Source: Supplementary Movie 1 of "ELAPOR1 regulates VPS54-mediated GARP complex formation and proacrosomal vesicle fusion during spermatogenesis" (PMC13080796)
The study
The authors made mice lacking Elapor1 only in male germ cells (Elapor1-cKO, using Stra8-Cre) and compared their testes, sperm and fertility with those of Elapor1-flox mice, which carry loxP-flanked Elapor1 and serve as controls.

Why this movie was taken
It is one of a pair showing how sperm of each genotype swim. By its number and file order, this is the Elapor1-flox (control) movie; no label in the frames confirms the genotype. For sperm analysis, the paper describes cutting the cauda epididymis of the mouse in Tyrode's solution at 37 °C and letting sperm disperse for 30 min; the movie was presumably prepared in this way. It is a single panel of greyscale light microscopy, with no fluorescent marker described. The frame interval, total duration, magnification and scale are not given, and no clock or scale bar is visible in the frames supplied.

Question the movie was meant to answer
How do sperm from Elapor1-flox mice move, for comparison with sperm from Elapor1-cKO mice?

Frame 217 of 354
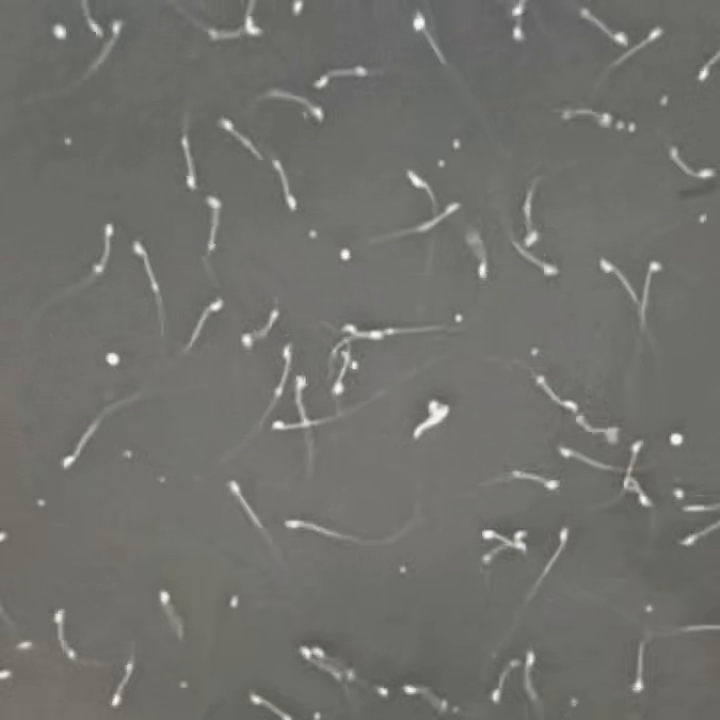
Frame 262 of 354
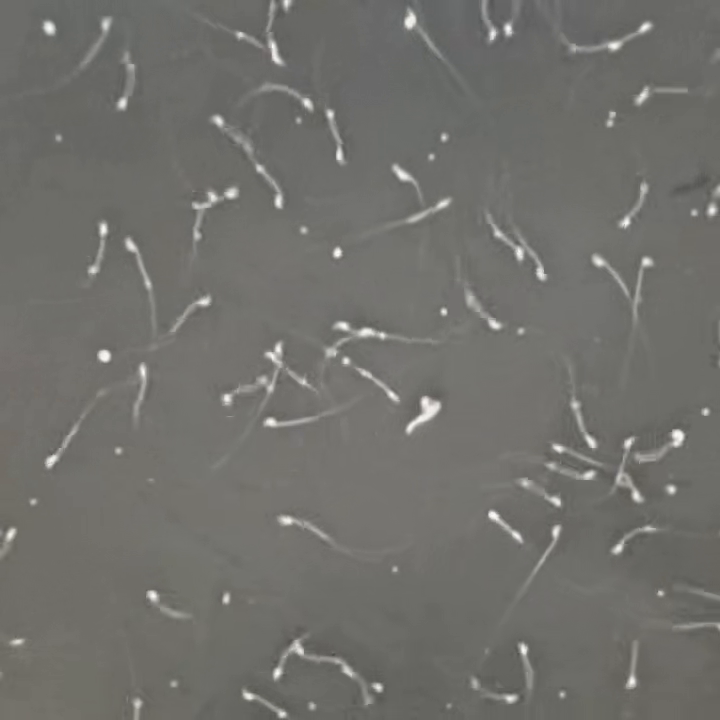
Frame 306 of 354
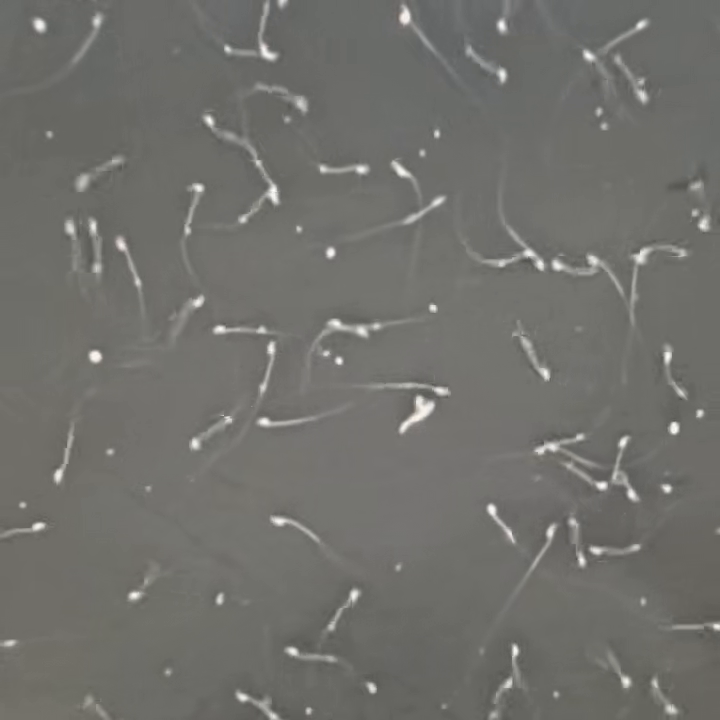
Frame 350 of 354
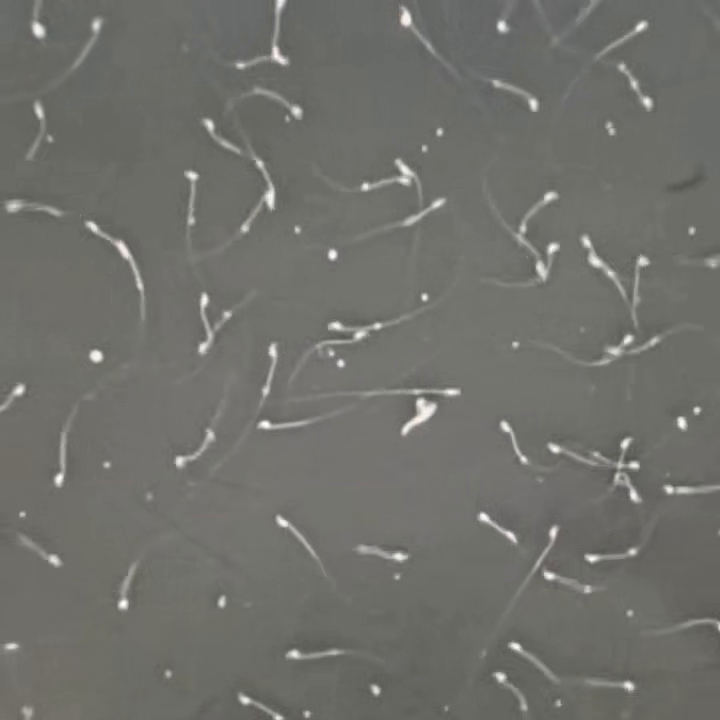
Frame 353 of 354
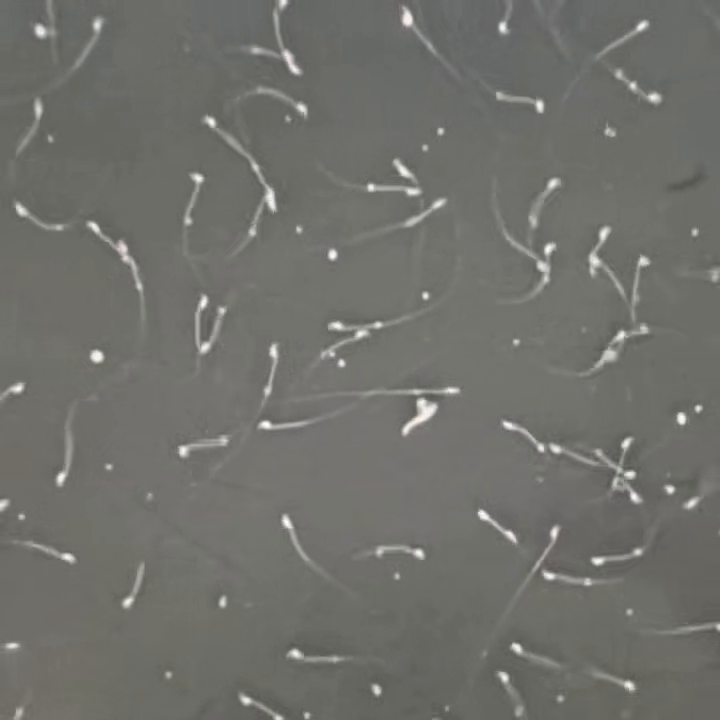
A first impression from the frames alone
A motile sperm straightens and nearly stops during the recording. Seen: this cell bends and advances from 262 to about 302. From about 312 to 353 it lies almost straight and sharply resolved, and its head creeps only slightly relative to the irregular body. The notes record its release but not this stop. Inference: this is a possible motile-to-quiescent transition in a live control cell, through adhesion along its length, capture at the irregular body, local ATP shortage or a signalled pause. If so, some straight, still sperm in either genotype could be stopped swimmers rather than cells that never moved. A neighbour's resting tail overlaps its rear, so small tail bends could be hidden.

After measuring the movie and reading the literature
A swimming sperm halts but keeps twitching
One control mouse sperm stopped moving forward and lay nearly straight, but it went on making ever smaller bends until about ten frames before the clip ended, so a true shutdown is not shown and the cause of the halt is unknown.

One sperm in the control movie swims past an irregular body and stops progressing. The first reader wondered whether it had become quiescent. The halt is real in this one cell; a switch-off is not shown, and its cause is not identified.

The cell is traceable frame by frame from 242. After drift correction its tip covers 64.5 px net between 286 and 312, then 10.4 px by 324 and 2.0 px over 345-354. An immotile neighbour jitters at 0.50 px per frame, against 4.85 while this cell swims and 0.71 at the end. Duplicate frames cannot produce this.

The reader's own refuting test was continued small beating after 312, and it is met until about 343. The head lifts at 313 and 319-323, dips at 324-328, recovers, and dips slightly at 341-343. Over 312-344 the midpiece moves sideways by 1.2-1.4 px (SD), against 0.3-0.44 px in the immotile control. The widely spaced stills had hidden this.

Two measurements go against a simple hold-up. The midpiece moves most, not least, where it passes the irregular body, so that body is not pinning it. And the bends shrink, from up to 8.9 px at 327 to 2.6 px at 341 and about 1 px afterwards; in the final ten frames the midpiece is as still as the control. Ten frames is no longer than one gap between bends, so a real stop cannot be told from a pause, and the movie ends before any restart could be seen.

The history helps. The cell was held near a resting sperm's tail at 205-240, was nearly straight and still at 259-271, and then bent strongly from 272. For this cell, lying straight was not final. It also corrects the claim that it was advancing from 262.

I favour attachment or hindrance at an unidentified site, at about even odds. An intrinsic waning of the beat is a serious rival, and run-down is less likely but open. Contact, energy and viability are untested.

The paper reports averages only: Figure 2E, total motility about 43% and progressive about 23% in controls. Figure 3, the supplement legends and Figure S2 show no swimming. The cKO movie has too few swimmers for a test. Babcock and colleagues (PMC4354980) already described mouse sperm whose swim ended in attachment and others that came free. What remains is progressive damping in one cell, and it has no bearing on the genotype comparison.

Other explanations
1. Intrinsic waxing and waning of the beat: about 30%. For: near-straight, nearly still phase at 259-271, strong bends from 272, damped bends after 312. Against: 1 cell only; the earlier phase could itself be a snag. 
2. Energy run-down or dying: about 12%. For: bend size declines and the last 10 frames match the control. Against: bends lasted to about 343, the cell had already restarted once, and no dye or ATP readout exists. 
3. Signalled quiescence: about 3%. Same evidence as rival 2, with no signal measured. 
4. Capture specifically by the irregular body: about 3%. For: place and time coincide. Against: pivot test above. 
5. Identity swap, drift or repeated frames: about 2%. Against: checks.

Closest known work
PMC4354980 (Babcock, Wandernoth and Wennemuth 2014; opened) is nearest. Same: mouse sperm in vitro, attachments that form and end without applied stimuli; Fig. 5F lists a 'transient linear swim terminated by attachment at t = 3.5 s' and a tethered cell that is released. Differs: for the analysed releasing cell beat frequency changed little; the passages read do not describe progressive damping to near-straight. What is left as new is only that damping, in 1 cell. 
Abstract only, leads not tests: PMC8159377 (tethered mouse sperm keep beating), PMC4667638 (intermittent slither swimming of human and bull sperm near a surface), PMC2991337 (bicarbonate activation of sperm motility).

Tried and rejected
Capture or pinning at the irregular body: rejected by the pivot test. 
First head tracker slipped to the midpiece after about frame 299; late speeds discarded for a check. 
Tilt from a check and curvature from a check touched the debris edge; replaced by a check. 
Sliding pixel activity was too coarse because other cells cross the box; a neighbour that seemed to pause and resume proved to be two cells by eye and is not counted. 
Colour-time and activity maps to look for a second halt were too crowded to count swimmers; no second case is claimed and absence is not claimed. 
No frame interval or scale, so no Hz or micrometre values.

